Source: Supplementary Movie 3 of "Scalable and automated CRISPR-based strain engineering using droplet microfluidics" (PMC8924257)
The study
The authors build a microfluidic chip with 100 wells. In each well, droplets held in oil with surfactant can be merged by electrowetting, and the cells in them electroporated with an exponential-decay pulse from electrodes patterned on the glass floor. They use it to transform and edit E. coli.

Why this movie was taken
It belongs to the tests of electroporation conditions, in which different voltages and electrode gaps (20 and 100 µm) were compared. Here the gap is 100 µm and the voltage 180 V; a companion movie uses 50 V with the same gap. The view is a single greyscale panel, with no fluorescent marker mentioned. The paper does not state the cells, strain or plasmid for this movie; the electroporation tests used E. coli with a GFP plasmid. No clock, scale bar or labels are visible in the two frames seen, and the frame interval and moment of the pulse are not given.

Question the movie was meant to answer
What happens in the droplet and at the electrodes when a pulse of this voltage is applied, and how long does any change last?

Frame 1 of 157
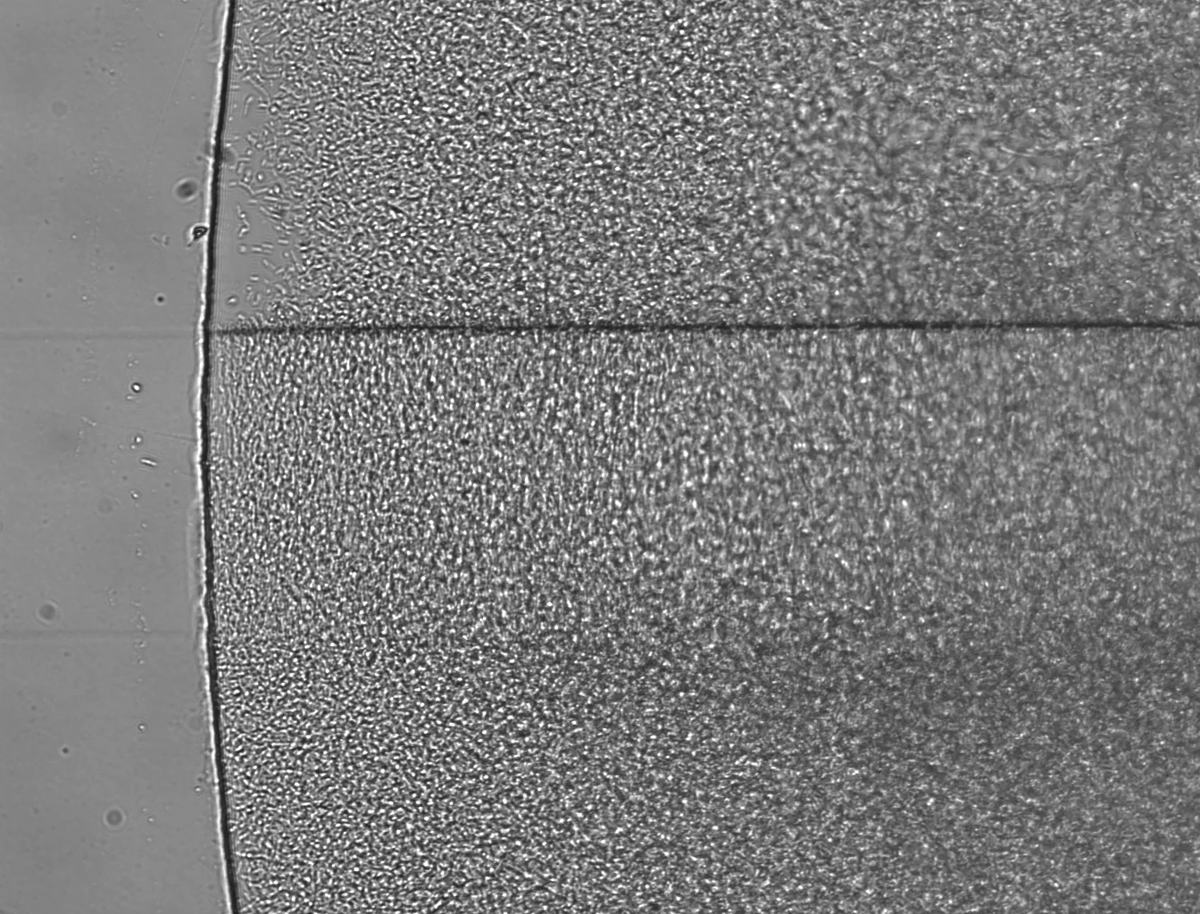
The system is a droplet densely packed with rod-shaped cells, most likely E. coli, bordered by surfactant-laden oil along the curved interface. Two faint lines in the oil continue toward the droplet and probably mark the facing electrode edges, with the 100 µm gap between them. In electroporation generally, a field charges each cell's membranes until pores open, letting DNA in; pores that reseal allow survival, while excessive field, heat or electrolysis kills. Here 180 V across 100 µm is nominally 18 kV/cm, within the usual range for E. coli. The movie asks how the cells, droplet and electrodes respond, and for how long.

The suspension already carries an orientation pattern. Within the gap the rods lie mostly across it, along the expected field direction, whereas over both electrodes they tend to lie along the edges. Polarised rods feel a torque that turns their long axes with a field, so a field may have acted before or may still act; flow or loading could also align them. In the companion 50 V movie the cells show no such order before the pulse and lie across the gaps after it, which makes an earlier pulse here a fair guess. Dark material lines only one electrode edge, perhaps cells drawn to it or an electrode reaction product. A cell-poor patch lies beside it at the interface. No bubbles are evident, and brightfield contrast cannot reveal pores, DNA uptake or viability.

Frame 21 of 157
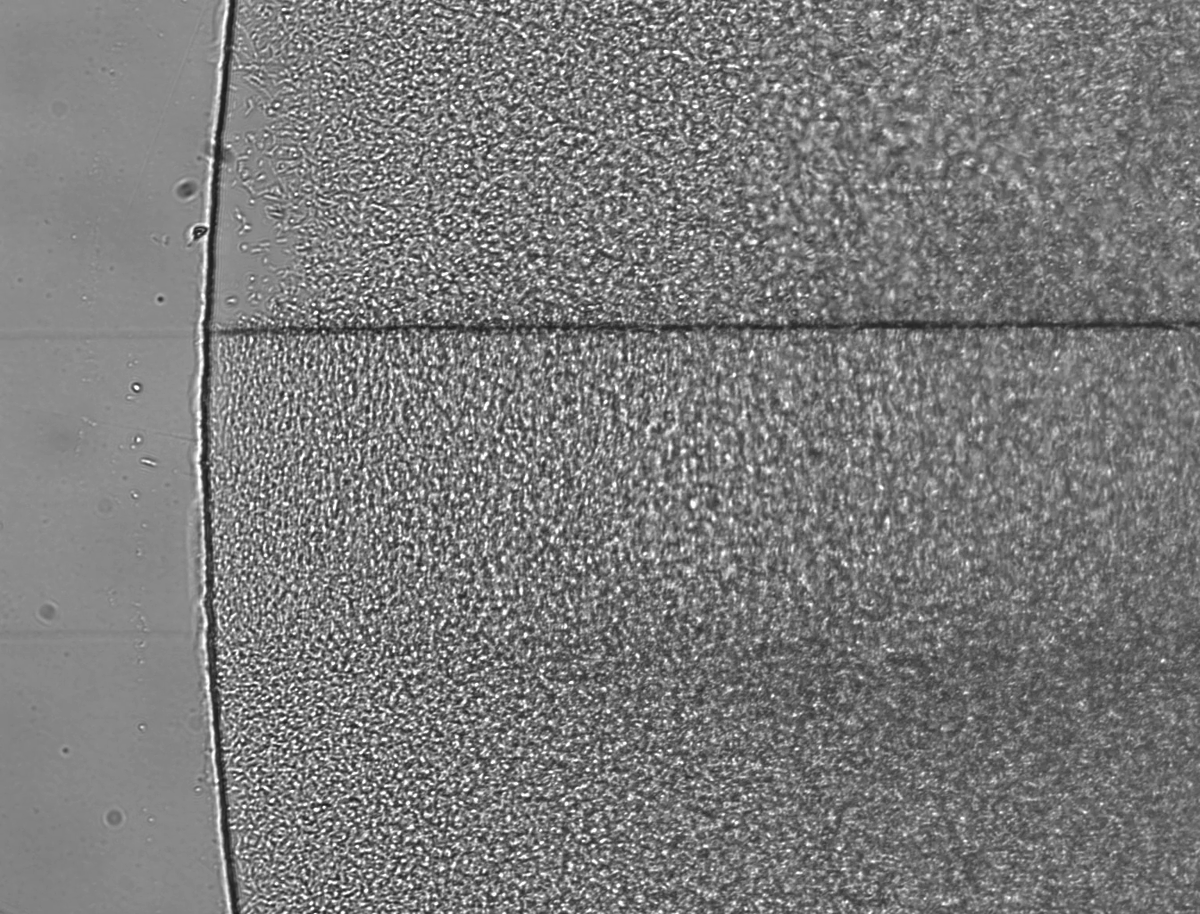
The suspension holds a nearly steady state. The rods in the gap still lie mostly across it and those over both electrodes still tend to lie along the edges, with no loss of order, so this pattern is not a momentary fluctuation. The fine cell texture reshuffles slowly and without net transport, so many cells are mobile but do not travel far between frames.

An exponential-decay pulse usually lasts milliseconds, so unless the frames are very closely spaced, the pulse is probably not acting throughout. A weaker sustained field could maintain the alignment, or rods turned earlier could be relaxing very slowly, because crowding hinders rotation.

The dark deposit stays along the same electrode edge without clear growth, suggesting adherent cells or reaction product rather than a transient. The interface stays put, the cell-poor patch persists and no bubbles appear, so there is no visible sign of vigorous electrolysis or droplet disruption. Membrane damage remains untestable here.

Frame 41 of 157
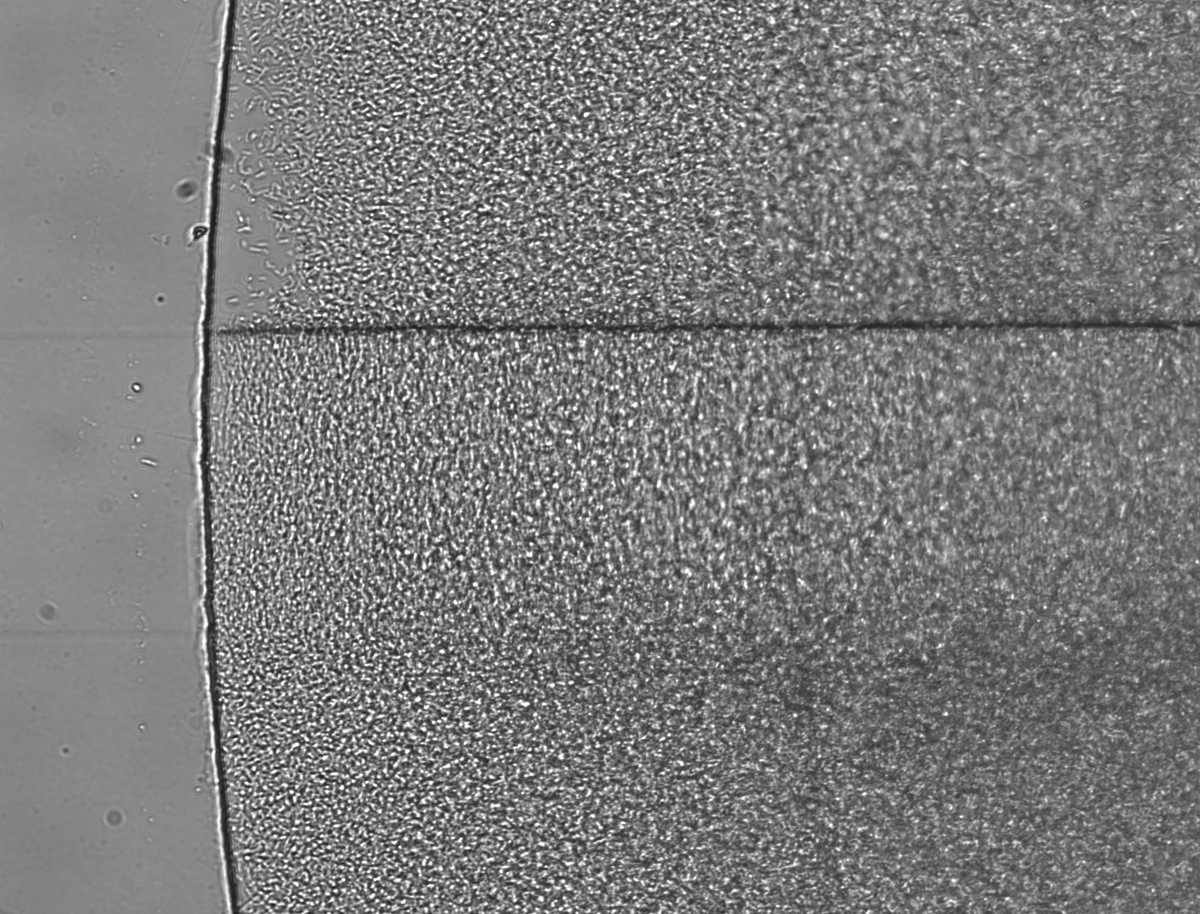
The suspension remains close to steady state, with no visible pulse-triggered transition. Rods in the gap still lie mainly across it and the rods over the electrodes still tend to lie along the edges, as strongly as before. The alignment therefore shows no relaxation over this stretch, which fits either a maintained field or crowding so tight that rods cannot turn back.

The cell-poor patch adds a clue about mobility. Its sparse rods shift position, yet the dense population does not fill it. Vigorous swimming should blur that boundary, so motion is probably mostly Brownian jostling, as expected for washed electrocompetent cells, although a short interval would also explain this.

The deposit stays confined to its edge, without clear growth or release, and neither bubbles nor interface movement appear. Visible stability does not show that the membranes are intact.

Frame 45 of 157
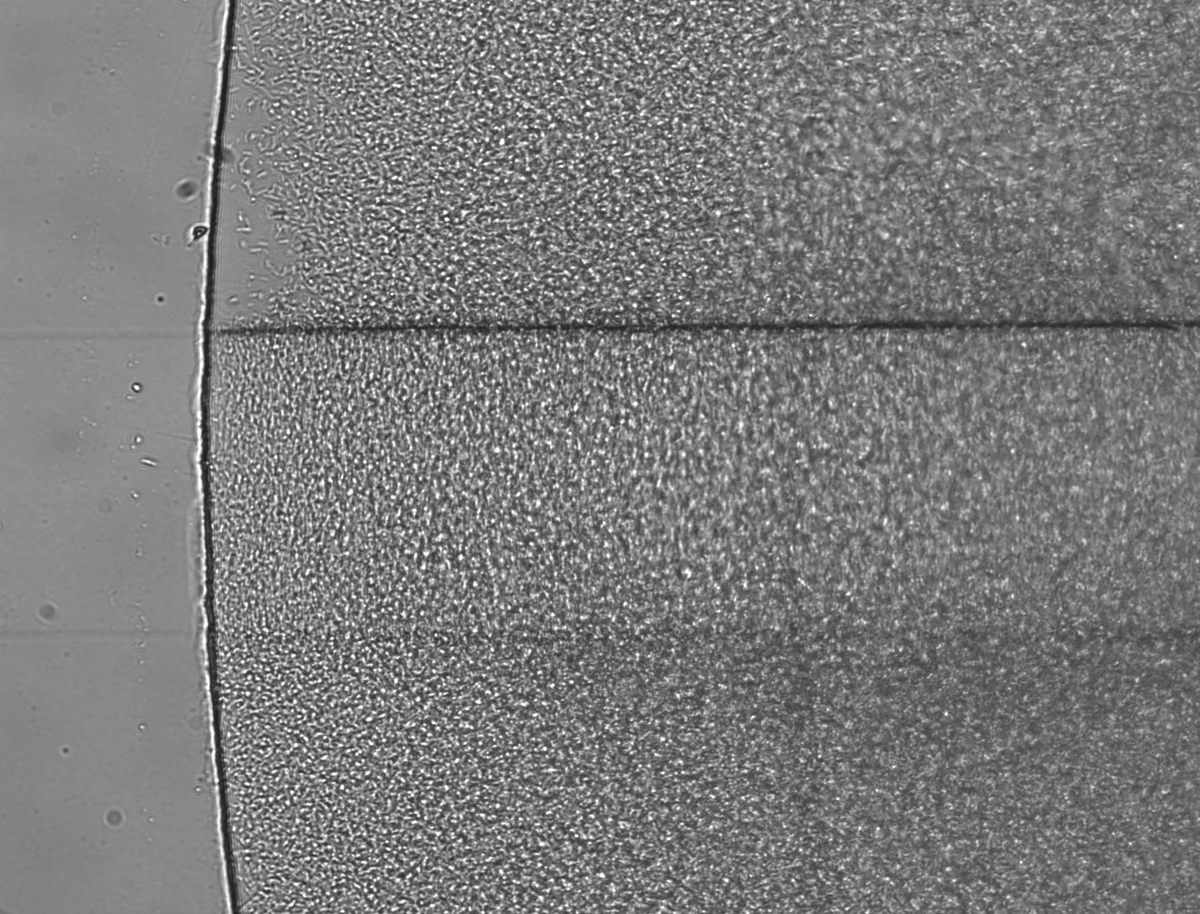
The suspension leaves its steady state only in the last frame of this stretch, and it does so across the field rather than in the gap alone. Up to then the cells reshuffle as before. Then the fine cell contrast drops by about 15%, equally in the gap and over both electrodes, while individual cells keep their places. At the same time the electrode edge without the deposit emerges inside the droplet as a faint line, the electrode beside the deposit darkens slightly, and the opposite electrode and parts of the gap become slightly paler.

A uniform loss of contrast with the cells still in place fits a pulse that began near the end of this exposure, so that a mostly undisturbed suspension is overlaid by a short moment of disturbed one. Permeabilised bacteria can lose solutes and scatter less light, but a change of that kind should be strongest in the gap, where the field is, and it is not.

Rods in the gap still lie mostly across it, so alignment preceded this change. The interface, sparse patch and deposit hold and no distinct bubbles are seen. Whether the change lasts cannot yet be judged.

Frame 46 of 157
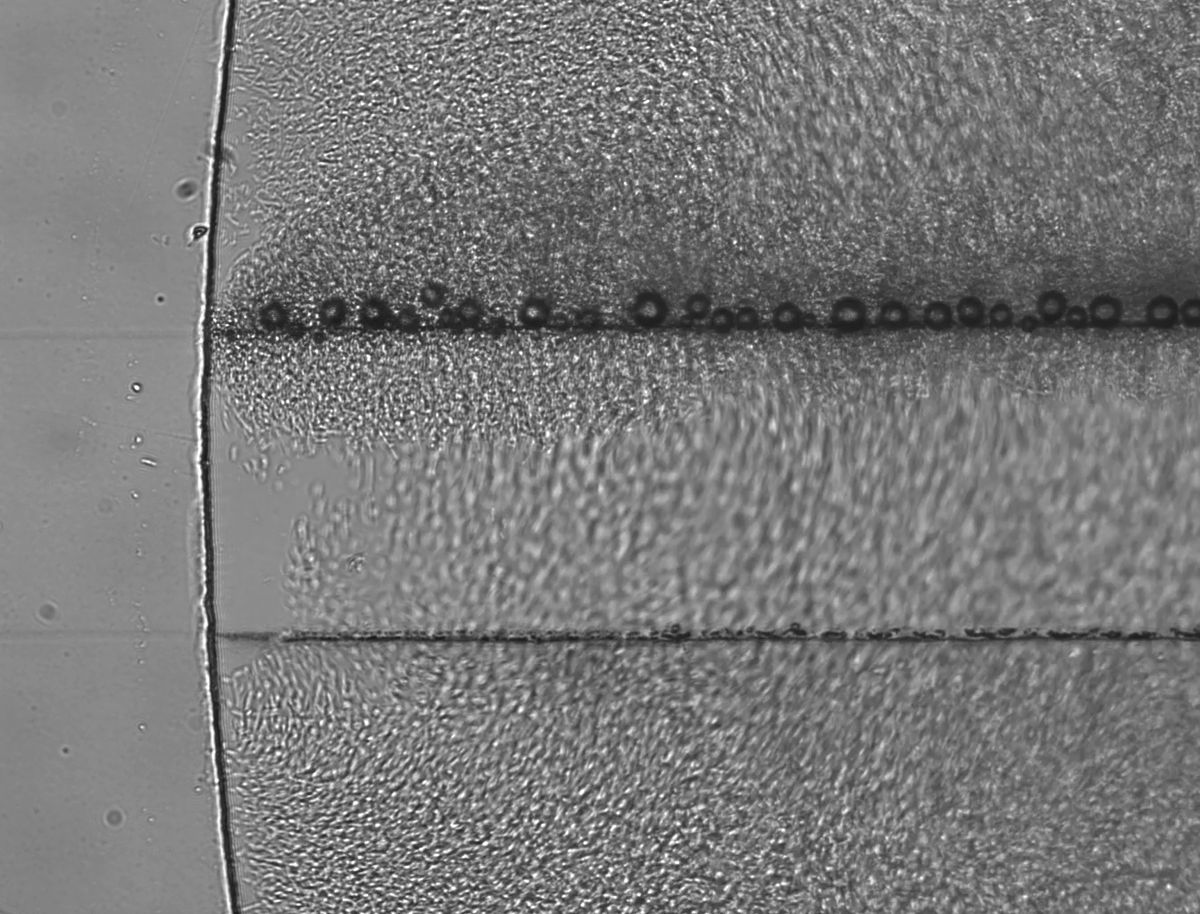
The droplet has now been hit by a strong electrical discharge: within one frame, water is electrolysing and the cells are thrown into new positions. Gas bubbles up to about 12 µm wide (judged from the 100 µm gap) line the electrode edge that carried the deposit, while broken dark material appears along the opposite edge. Water reduction yields twice as much gas as oxidation, which would make the bubbly edge the cathode, but the polarity is not shown. The opposite material could be damaged or corroded electrode film, aggregated cells, or a little trapped gas.

The cells have shifted toward the bubbly edge. They form a dense, fine-grained band there, reaching about 23 µm into the gap deep in the droplet and 37 µm near the oil. Across the rest of the gap they are fewer and out of focus, with a cell-free pocket opening at the oil interface beside the opposite edge. Density also rises over the bubbly electrode, where cells partly fill the sparse patch, and falls over the opposite one. Electrophoresis or electrically driven flow during the pulse could move cells this far, and expanding bubbles may add to it; negatively charged cells should migrate to an anode, so this direction sits awkwardly with a cathode unless flow dominates. Cells in the gap streak nearly across it and those over both electrodes obliquely, suggesting flow. The interface holds. Pore formation remains unseen.

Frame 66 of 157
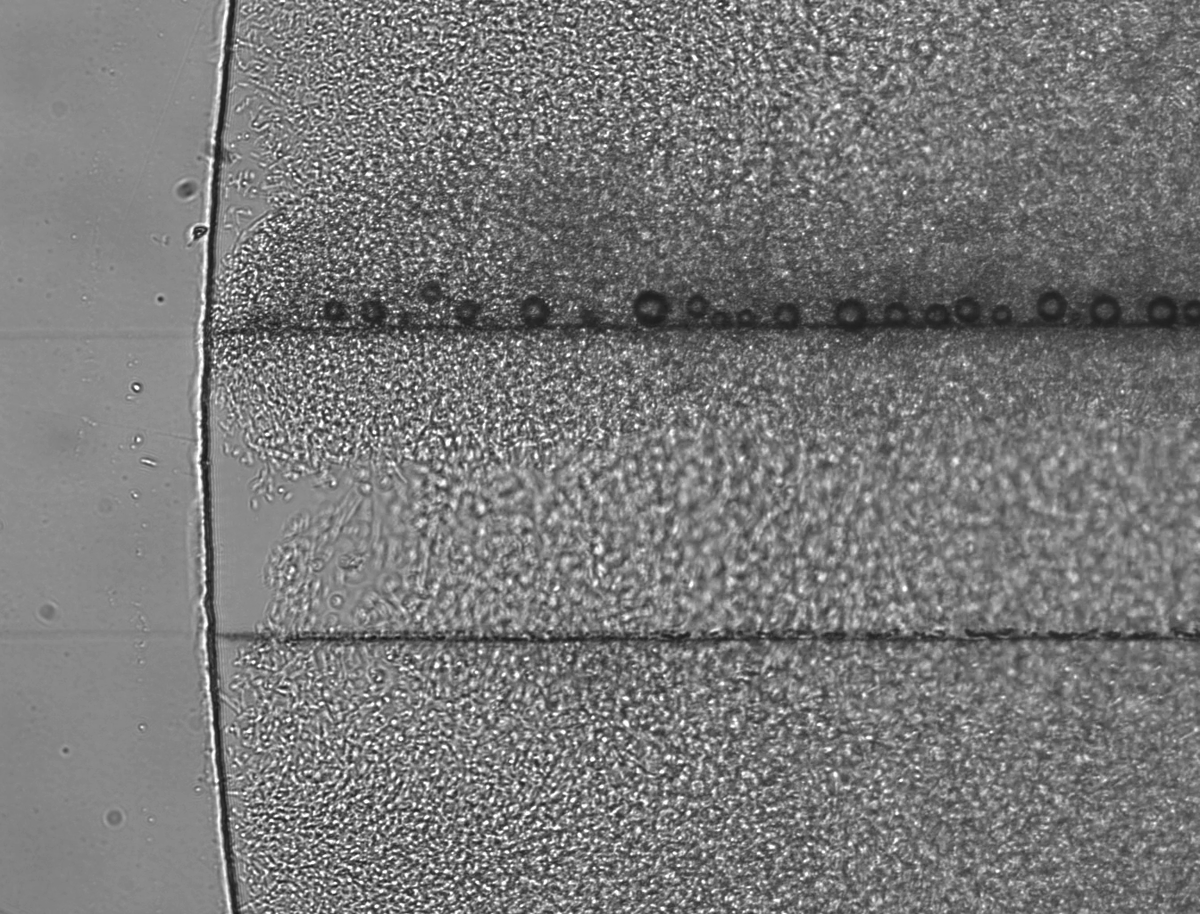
The discharge is over and the droplet is relaxing, first by a backflow and then by slow loss of gas. Over about the first ten frames the cells in the gap drift back toward the opposite electrode, about 2.5 µm per frame at first deep in the droplet and then ever more slowly, about 13 µm in all. The liquid is probably recoiling as the disturbance dies away. The fine-grained band is carried with it: its border moves from about 23 to 30 µm from the bubbly edge deep in the droplet but only about 2 µm near the oil, and cells creep in at the margin of the still mostly empty pocket.

No new bubbles form. Small ones vanish first, those near the oil shrink faster, and the largest have begun to shrink too, from about 12 to about 11 µm. That fits gas dissolving by diffusion, with the oil probably acting as an extra sink. The opposite edge's dark fragments keep the same shapes and extent, which favours solid electrode damage or deposit over gas.

The oblique streaking over the electrodes fades within about three frames and the strong streaking across the gap within about eight. The rods near the oil then lie across the gap more weakly than before the pulse, so the discharge disordered them. Lasting cell damage cannot be judged.

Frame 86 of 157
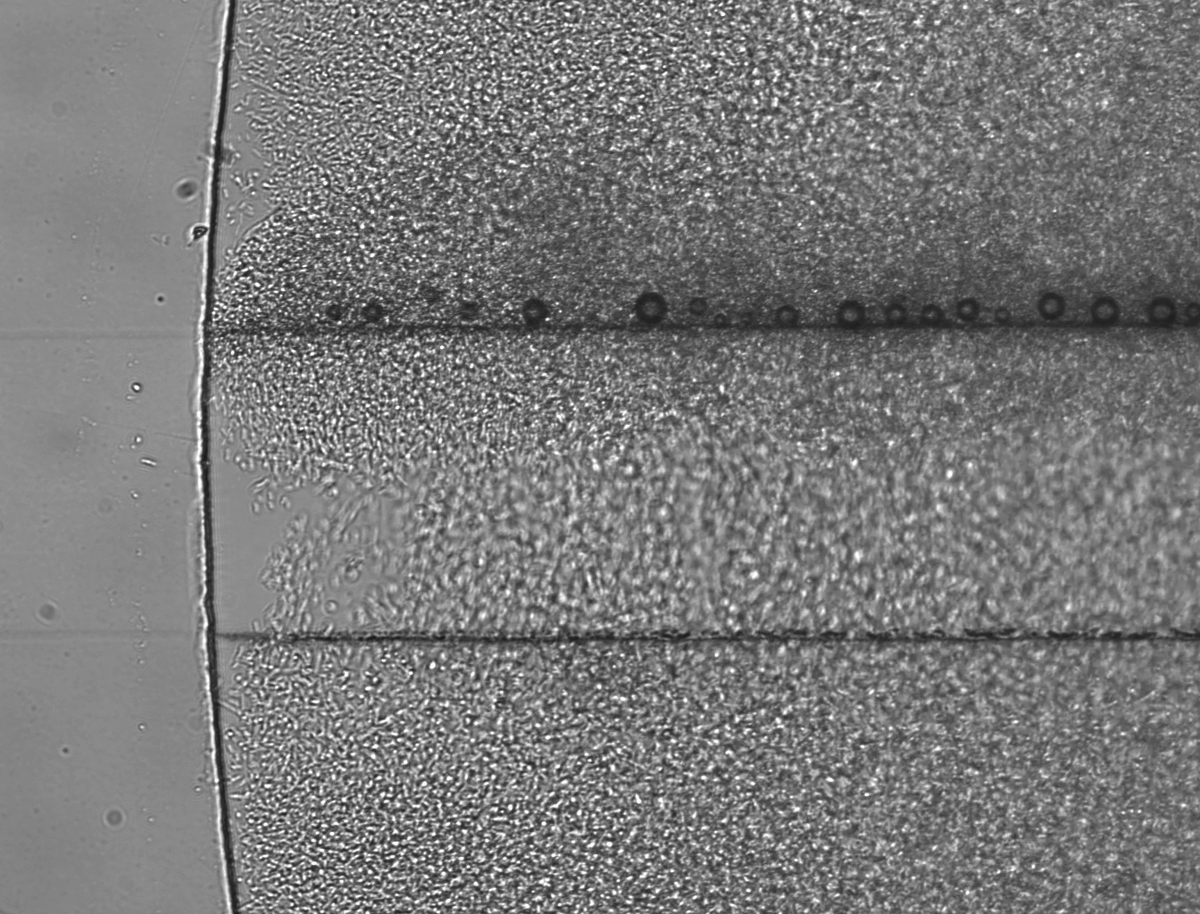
The droplet keeps relaxing without a new pulse: its gas is being lost steadily, while the cells hold most of the pattern the discharge imposed. Bubbles of all sizes shrink, the largest now to roughly 10-11 µm, and several small and mid-sized ones nearly vanish. Size and place both matter: bubbles of similar starting width lose gas about twice as fast near the oil as deep inside, so the oil probably takes up gas. Large ones shrink too, so gas is not simply passing from small bubbles to large ones. The dark fragments on the opposite edge keep their shapes while the bubbles shrink, so they are more likely solid than gas.

The fine-grained band's border creeps only a few micrometres further and the pocket stays mostly empty, which favours slow local jostling over swimming or sustained flow. Rods in the gap near the oil begin to lie across it again, about half as strongly as before the pulse. A weak residual field or crowding could produce this return of order. Cell survival cannot be judged.

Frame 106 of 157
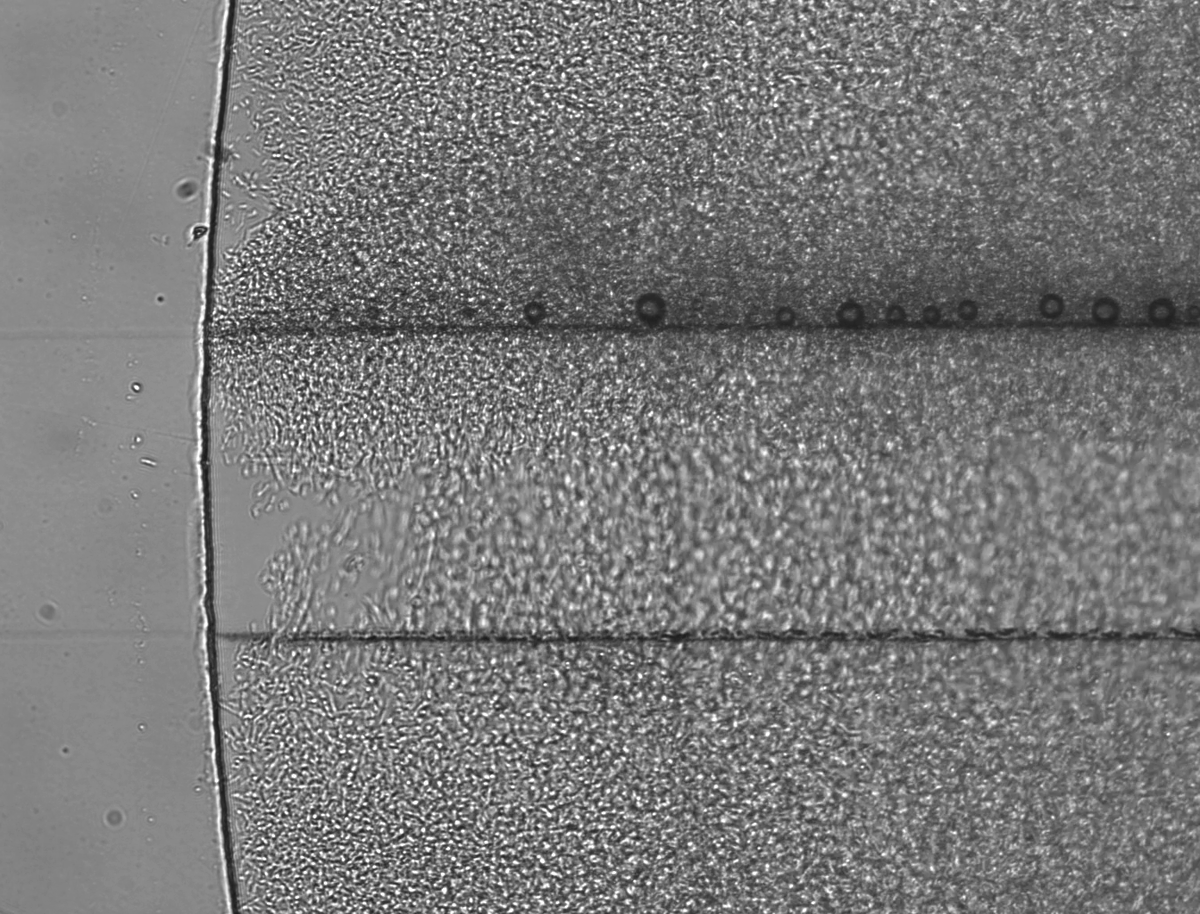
The droplet continues to clear its electrolysis gas, while the rods regain their orientation without regaining their old places. Most of the smallest bubbles have faded to faint spots or vanished and mid-sized ones shrink. The largest are down to about 9-10 µm, so they too have lost roughly half their gas, as expected for steady dissolution. On the opposite edge the dark fragments keep the same shapes and extent. Gas should dissolve alongside the bubbles, so this material is probably a solid product or damage of the electrode.

The rods across the gap are turning back to lie along the expected field direction, near the oil almost as strongly as before the pulse, and in the pale zone slightly more so. Thermal motion alone should scatter them, so a weak sustained field, crowding or chain-like packing of neighbouring cells may be guiding them. The coarse texture just past the fragments, over that electrode, does not advance. The fine-grained band and the mostly empty pocket hardly change, so mixing remains slow and nothing suggests vigorous swimming. Orientation is therefore recovering faster than cell position; membrane resealing and survival stay unknown.

